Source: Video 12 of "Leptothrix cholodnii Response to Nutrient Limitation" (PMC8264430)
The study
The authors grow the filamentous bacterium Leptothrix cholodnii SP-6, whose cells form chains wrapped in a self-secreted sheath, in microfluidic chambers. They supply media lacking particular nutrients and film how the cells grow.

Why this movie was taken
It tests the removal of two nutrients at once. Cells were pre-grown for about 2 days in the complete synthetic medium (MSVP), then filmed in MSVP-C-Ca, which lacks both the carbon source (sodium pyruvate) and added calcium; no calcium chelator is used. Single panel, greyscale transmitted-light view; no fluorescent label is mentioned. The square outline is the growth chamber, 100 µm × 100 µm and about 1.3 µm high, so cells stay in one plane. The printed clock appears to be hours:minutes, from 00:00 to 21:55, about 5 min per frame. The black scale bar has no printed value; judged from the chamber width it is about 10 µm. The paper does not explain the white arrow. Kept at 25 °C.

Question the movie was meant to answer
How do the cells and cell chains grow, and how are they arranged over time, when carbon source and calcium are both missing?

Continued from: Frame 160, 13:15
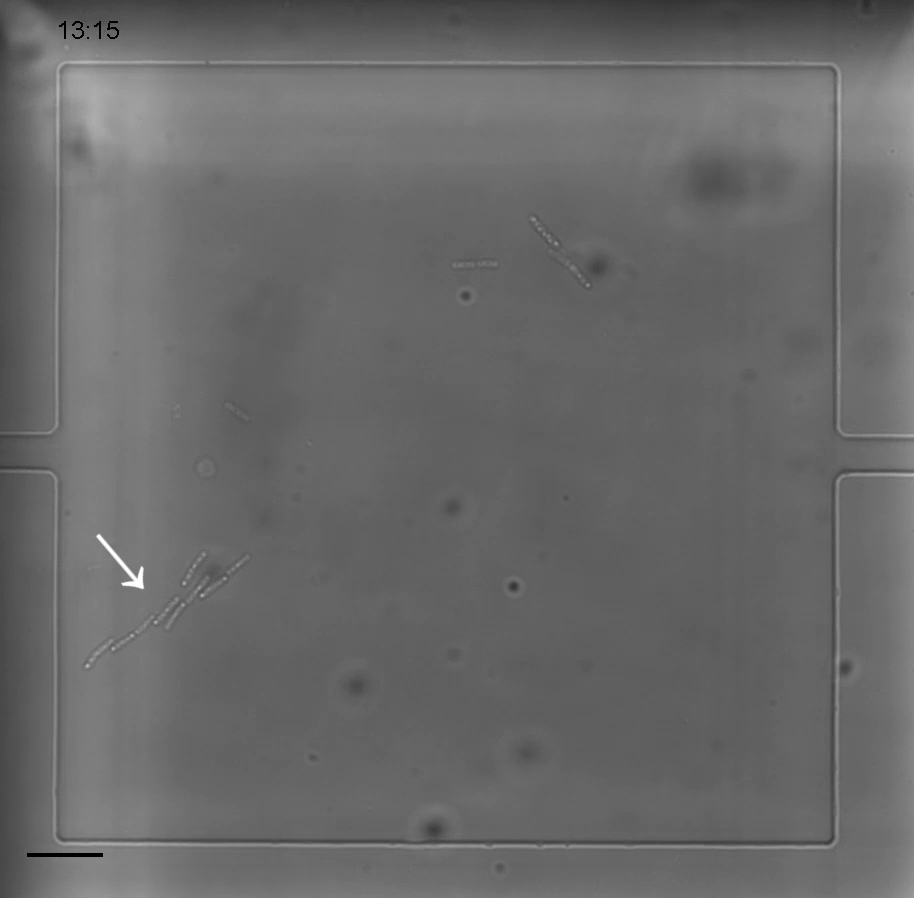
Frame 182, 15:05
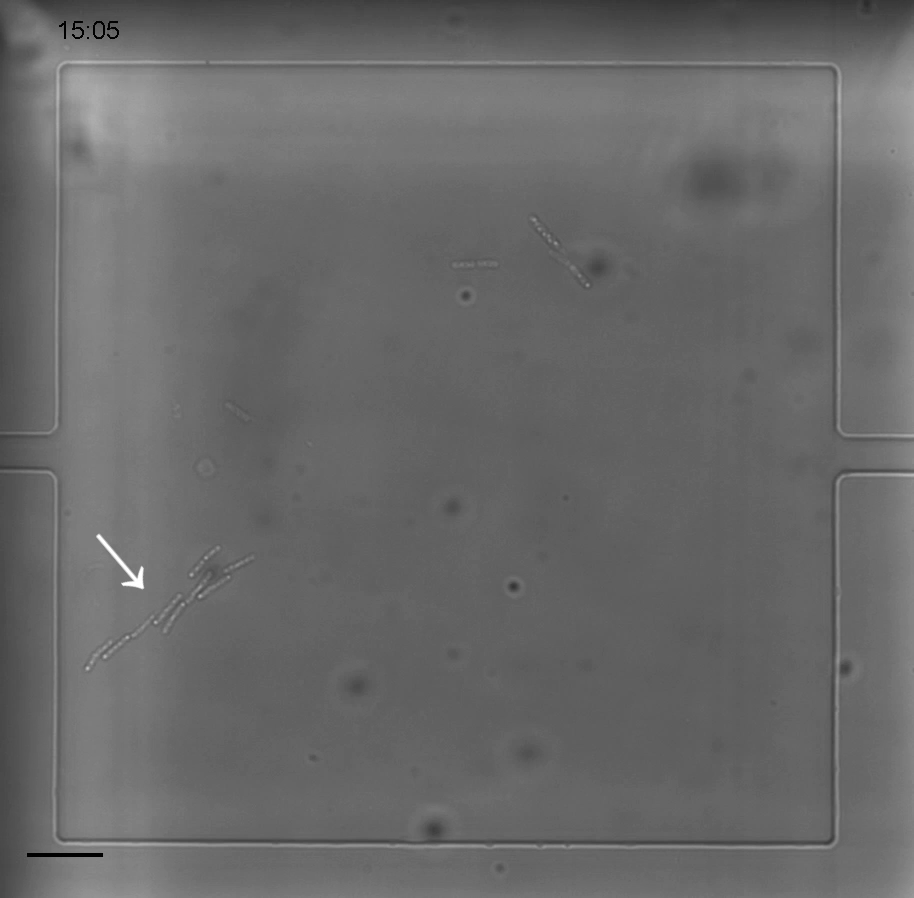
The arrowed lineage keeps growing, and its weak junctions turn much of that growth into sliding. Its units lengthen by roughly 10–15% together, some 6–7% per hour, so the slower pace of 13:15 persists but does not clearly fall further. The separated unit now bends slightly at its midpoint, between two bright granules, so it is probably already dividing; I see no other clearly new unit.

The second unit from the outer end pushes about 1.4 µm past the outermost one, so the two now lie side by side. At the opposite end, the last unit tilts away from its neighbour by about 14:30, probably another failed junction. The whole group therefore spans less than 1 µm more than before.

The separated unit gradually moves outward about 1.5 µm and turns slightly. The stalled cells stay still, so bulk flow is unlikely; contact or an unseen fibril could be transmitting its neighbours' growth. All daughters remain clustered, so weak linkage need not mean dispersal.

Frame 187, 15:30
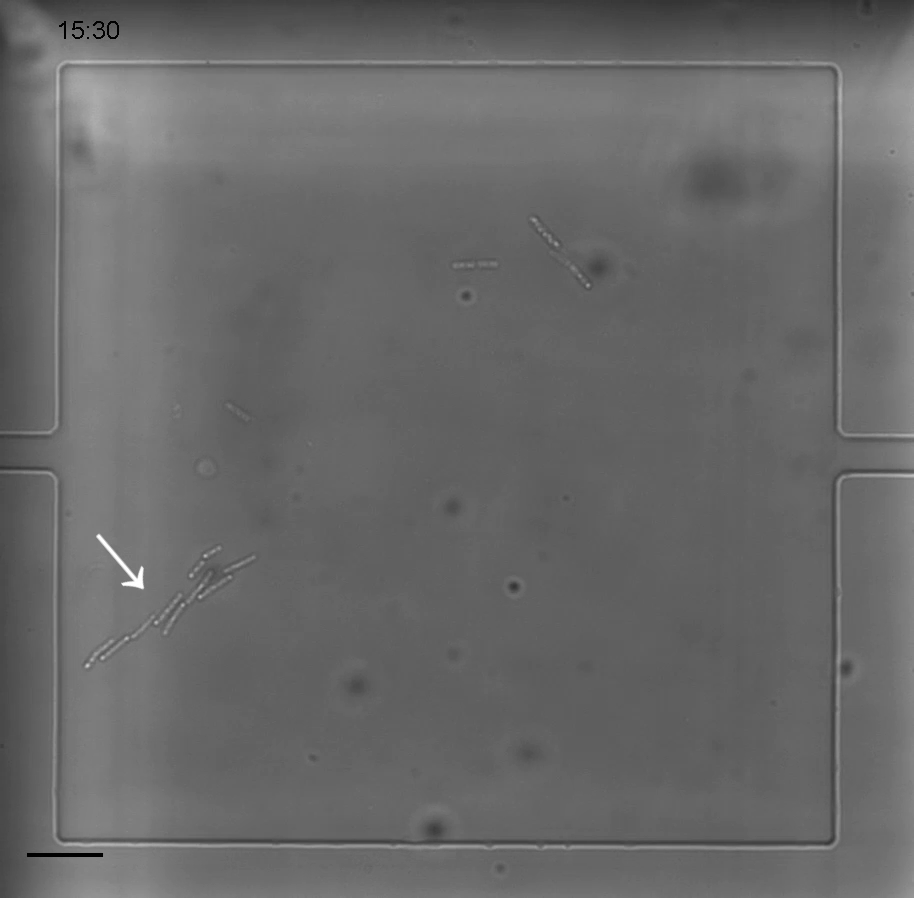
The detached cell of the arrowed lineage now separates into two daughters, which stay close together but are kinked and slightly offset. At about 6% per hour, a 5 µm cell should gain only about 0.1 µm in 25 minutes, so the septum was built earlier, as its midpoint bend at 15:05 suggested, and its link fails now.

This cell no longer lies in line with the chain, so end-to-end pushing by neighbours is not needed to break a junction. Turgor acting on a weak new septum, or drag on the daughters, could bend it. The daughters are about 2.5 and 3 µm long, as expected from halving a cell of 5–5.5 µm, so this division alone does not show cells shrinking as carbon tightens.

The outermost two units slide perhaps 0.3 µm further alongside each other. The intact stalled cells, the ghost and the short rods stay as they were.

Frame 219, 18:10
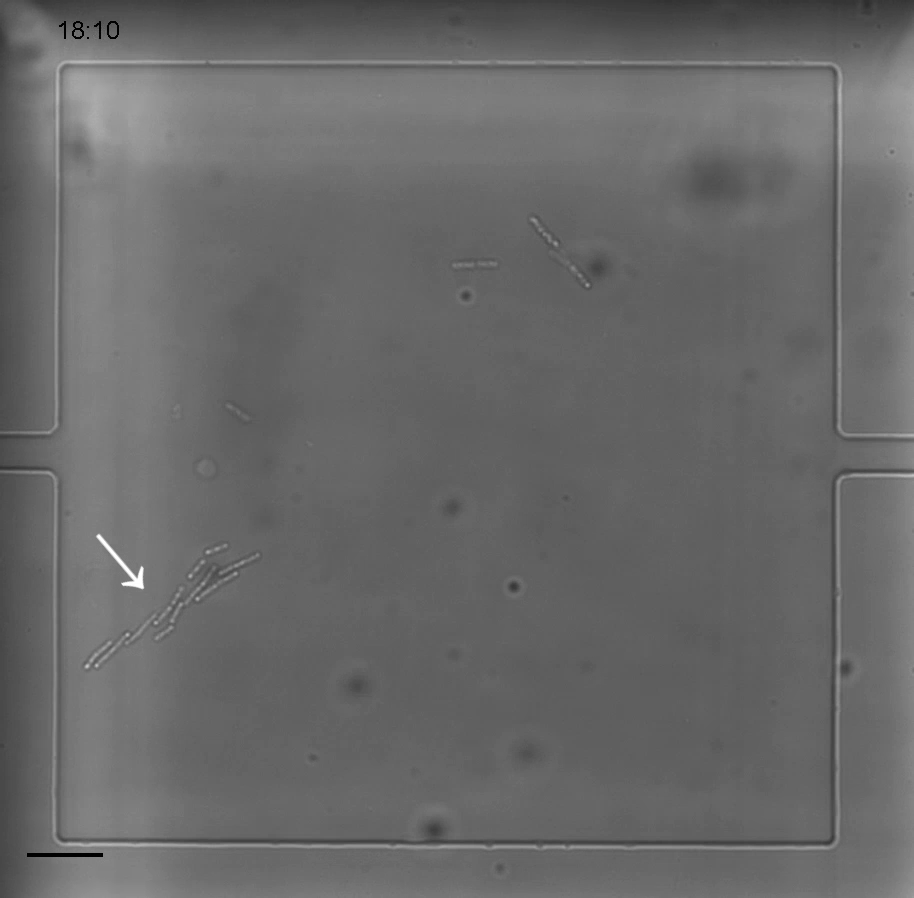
The arrowed lineage is still making biomass after 18 hours, and its loosely linked cells fold the new length into overlaps instead of extending a chain. Its summed cell length rises to roughly 50 µm, about 6–7% per hour, so the slower pace seen since 13:15 is holding. The group as a whole spans less than 1 µm more. Several inner cells now reach 5–6 µm and slide further past one another, while the outermost cell gains nothing measurable and has scarcely lengthened since about 13:15, so growth is uneven even within this lineage.

One of the two daughters freed at 15:30 swings by about 15°, then back by about 25° between 16:25 and 16:50, while its sister hardly turns, as if it were loosely hinged or jostled rather than held in a sheath.

The side-lying inner cell separates abruptly at about 18:00–18:10, and one daughter shifts outward by about 1 µm. A neighbouring cell develops a slight kink, probably at another division site. Turgor and growth strain probably break weak septal links after division, but the missing calcium and missing carbon cannot be told apart as causes.

The ghost in the stalled pair stays faint, while its two living neighbours and the short rods keep their size and contents.

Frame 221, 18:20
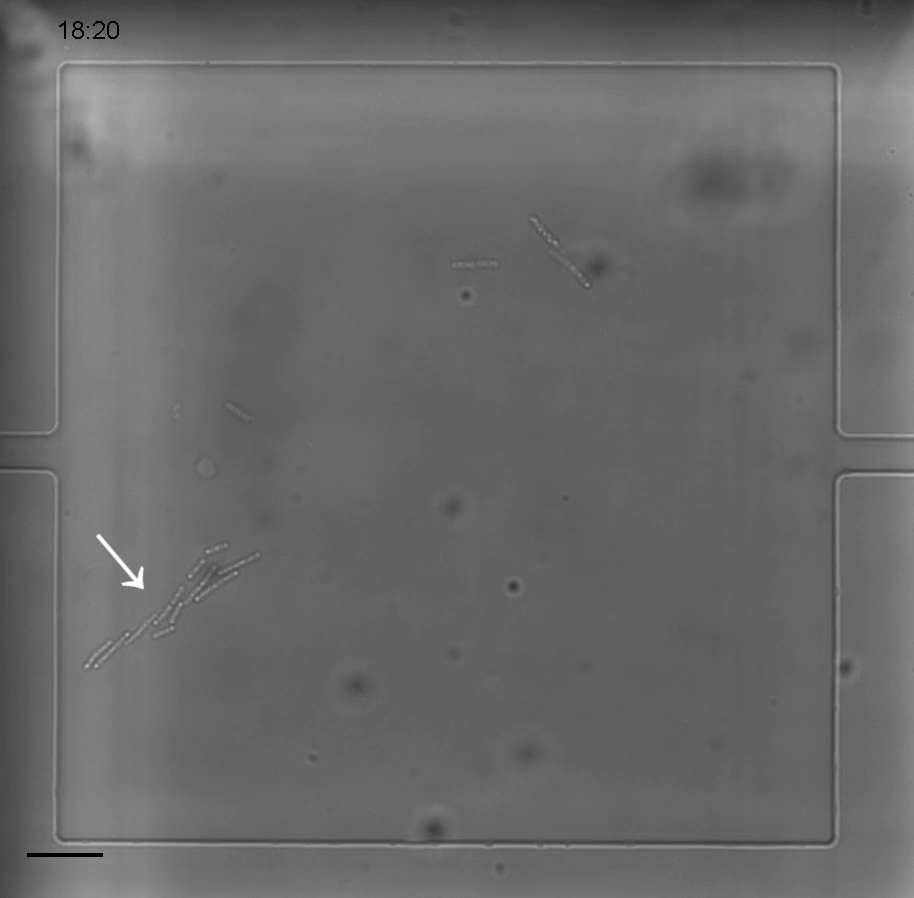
The newly freed daughter of the arrowed lineage swings on one end, while the rest of the group shows no resolvable growth, division or sliding. At about 6% per hour, a 5 µm cell should gain only 0.05 µm in ten minutes, so no visible elongation is expected.

This daughter, about 3 µm long, turns roughly 10–15° away from the chain's axis. Its end nearest its sister barely moves, while its far end swings a few tenths of a micrometre. The septal link may therefore have failed only partly, leaving a fibril or strip of wall as a hinge, though simple contact could hold that end too. The turn is too quick for its own growth to drive. Residual strain from the recent separation, or Brownian jostling of a weakly anchored cell, is more likely; bulk flow is not, because the stalled pair and short rods stay still. It also suggests that no stiff sheath holds this daughter in line.

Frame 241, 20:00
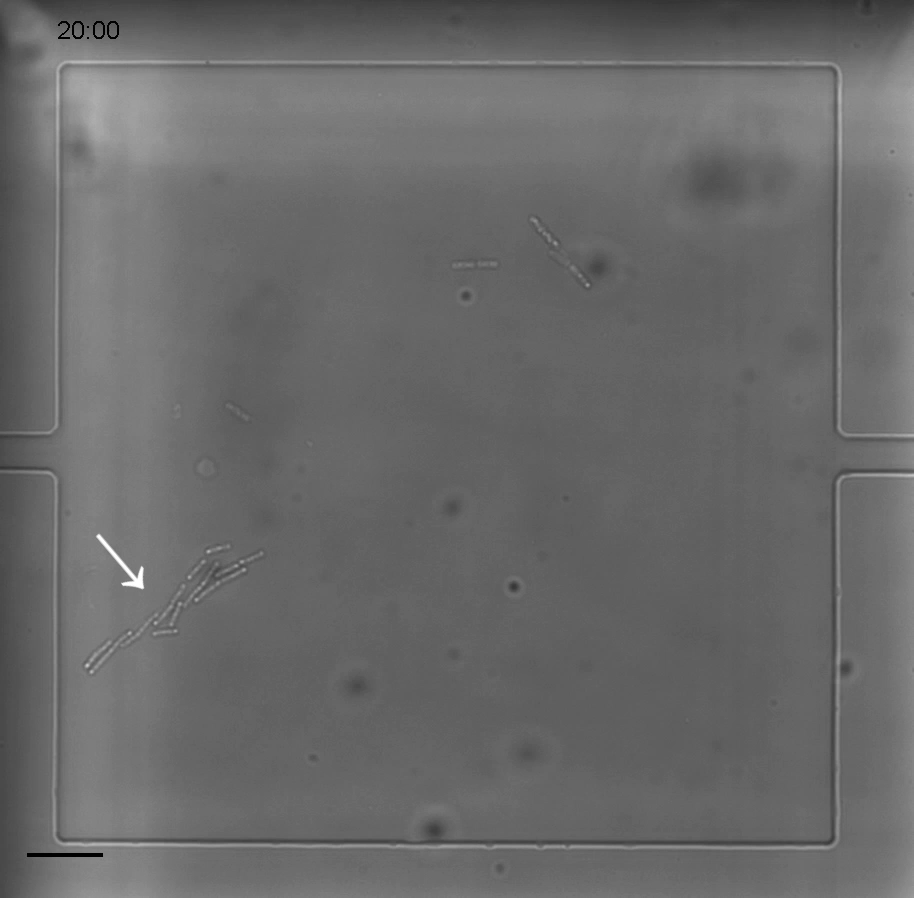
The arrowed lineage still grows after 20 hours, and failing junctions keep turning new length into sliding. The longest cells or undivided pairs on the inner side gain about 1 µm or more, reaching 7–8 µm, in line with the earlier rate, so carried-over resources have not yet run out. Next to the outermost cell, its neighbour lengthens from about 6 to 7.5 µm without a visible break; its inner end stays almost in place, so its own elongation drives its outer end outward by roughly 1 µm until the two ends are about level. The outermost cell itself still does not lengthen.

At the opposite end of the group, the cell that tilted away at 14:30 divides: a gap between two bright granules near its middle opens into a slight offset by about 19:20–19:35.

The short daughter freed earlier turns about another 15–20°, mostly by 19:00, and lengthens slightly. Both its ends now shift, which weakens my 18:20 idea of a fixed hinge; growth against neighbouring cells may help turn it.

The ghost, its living neighbours in the stalled pair and the short rods do not visibly change, so growth remains confined to one lineage, and not to every cell of it.

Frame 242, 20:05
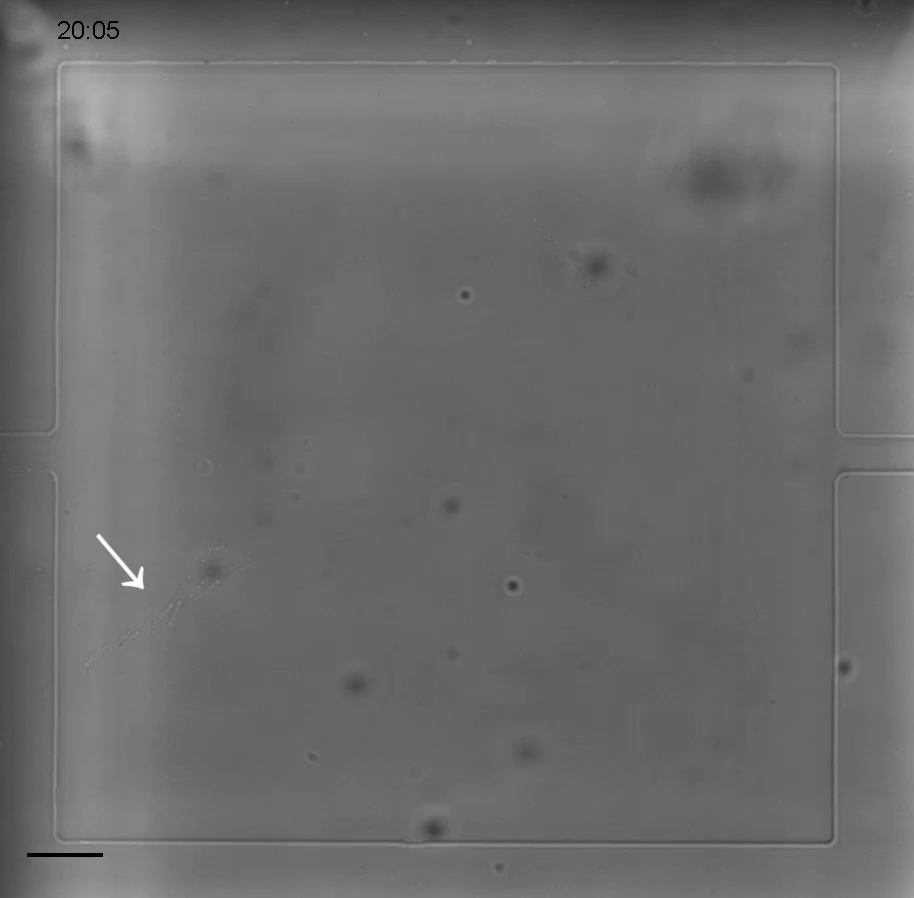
The cells show no demonstrable growth, division or rearrangement in these five minutes. At 5-6% per hour, even the longest cell of the arrowed lineage should gain only about 0.03-0.04 µm, far too little to resolve. Their near-disappearance is not lysis or dispersal: growing and stalled cells fade at the same moment as the chamber walls, which points to another focus shift.

Faint rows of points still trace the arrowed lineage along its earlier overlapping arrangement, so the group has not scattered. If these points are the storage granules, some compact inclusions remain after 20 hours of growth without supplied pyruvate, consistent with a reserve that is not yet spent. Only a few points mark the stalled pair and the short rods leave almost none, but this focus cannot show whether their granules have changed. Small movements of the turned daughter or the newly divided outer cell would also be missed here.

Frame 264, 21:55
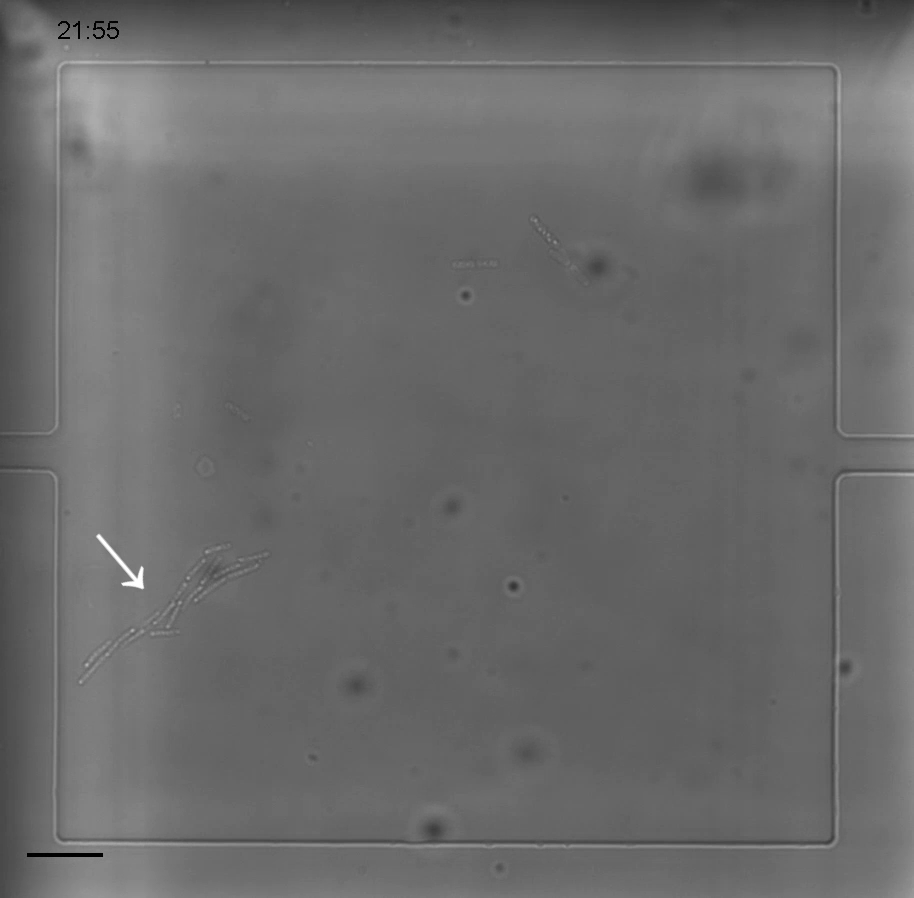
A second cell of the stalled pair now appears to die. Between about 20:30 and 21:00 the outer cell of the segment that already held the ghost loses its bright granules and fades to an outline, while the partner segment keeps clear granules in the same focus. It is probably lysis again, so stalling can end in death rather than stable dormancy.

The arrowed lineage still grows near 22 hours, reaching roughly 65 µm of summed length, about six times its starting length, in some 16 units. At the outer end, the former second cell elongates to over 9 µm, probably two undivided cells, and pushes about 1.5 µm outward, now leading the non-growing outermost cell by roughly 2 µm. Its inner neighbour snaps in two at about 20:30, and the daughters slip alongside each other. At the inner end, one of the side-by-side cells slides about 1 µm along its neighbour and shows a fresh break by 21:55. The turned daughter lengthens slightly without much more rotation.

The growing cells and short rods reappear intact after 20:05, confirming a focus change. Bright granules persist in the growing lineage, so if they are polyhydroxybutyrate, some reserve remains.

Overall, missing carbon and calcium did not stop growth at once, but only one lineage sustained it, forming a loose, overlapping cluster instead of a chain. This movie alone cannot assign that looseness to calcium or to carbon.

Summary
*Leptothrix* rods elongate and divide, and their daughters normally stay joined inside a secreted sheath, so growth lengthens a chain. Here the chain failed while growth continued in one lineage. The arrowed chain broke within 15 minutes, probably at a septum already built. All cells first elongated; the short rods stopped by about 04:05 and the other granular pair by about 06:15. The arrowed lineage grew from about 11 µm of summed length to 31 µm at 10:30, 50 µm at 18:10 and roughly 65 µm at 21:55, slowing from about 9–10% to 6–7% per hour; even within it, the outermost cell stopped by about 13:15. Its daughters kinked, separated and slid alongside one another, notably around 03:45, 12:00, 18:05 and 20:30, forming a loose, overlapping cluster. Two cells of the stalled pair became faint ghosts, at about 10:40–10:55 and 20:30–21:00, probably by lysis, because neighbours in the same focus stayed bright. The contrast losses at 07:10, 07:50 and 20:05 were focus changes that reversed.

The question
Partly answered. Without supplied pyruvate or added calcium, growth persists in one of four starting filaments or rods for nearly 22 hours, while the others gain roughly 25–40% and stop, and one of them loses two cells. Division continues, but daughters become short, offset, side-by-side pieces that remain clustered (10:30, 18:10, 21:55). The paper's other movies suggest how the two losses combine. In complete medium, filaments grow about 30% per hour as long, unbroken chains. Without calcium alone they grow about 15% per hour as chains that later break and overlap. Without carbon alone, rods grow about 4–6% per hour and separate, but faint parallel lines, probably emptied sheath, bridge some gaps; no such lines show here or in the calcium-free gaps examined. So slow growth probably reflects carbon loss, and the lack of a sheath holding daughters in line calcium loss. These are single movies with few cells, no sheath label, and possible residual calcium and pyruvate.

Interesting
First, the arrowed lineage grows about sixfold in length. Granules alone, even if polyhydroxybutyrate, could hardly fund that. Cells may use residual carbon or become less dense. I am confident of the growth, not its source. Isotope-labelled pyruvate, Nile red and quantitative phase imaging could test this.

Second, two stalled cells become ghosts within about 15–30 minutes each, while their partner segment keeps its granules. Calcium suppresses autolysis in related *Leptothrix* and acid-induced autolysis in SP-6 (PMC4381217), so missing calcium may make starving cells fragile. Confidence is high for the loss of contents, moderate for death. Viability dyes and calcium add-back would test it.

Third, separated daughters stay clustered, suggesting residual fibrils or surface adhesion. Confinement or simple lack of flow is also possible, so confidence is moderate. Fibril staining and gentle flow could distinguish these.

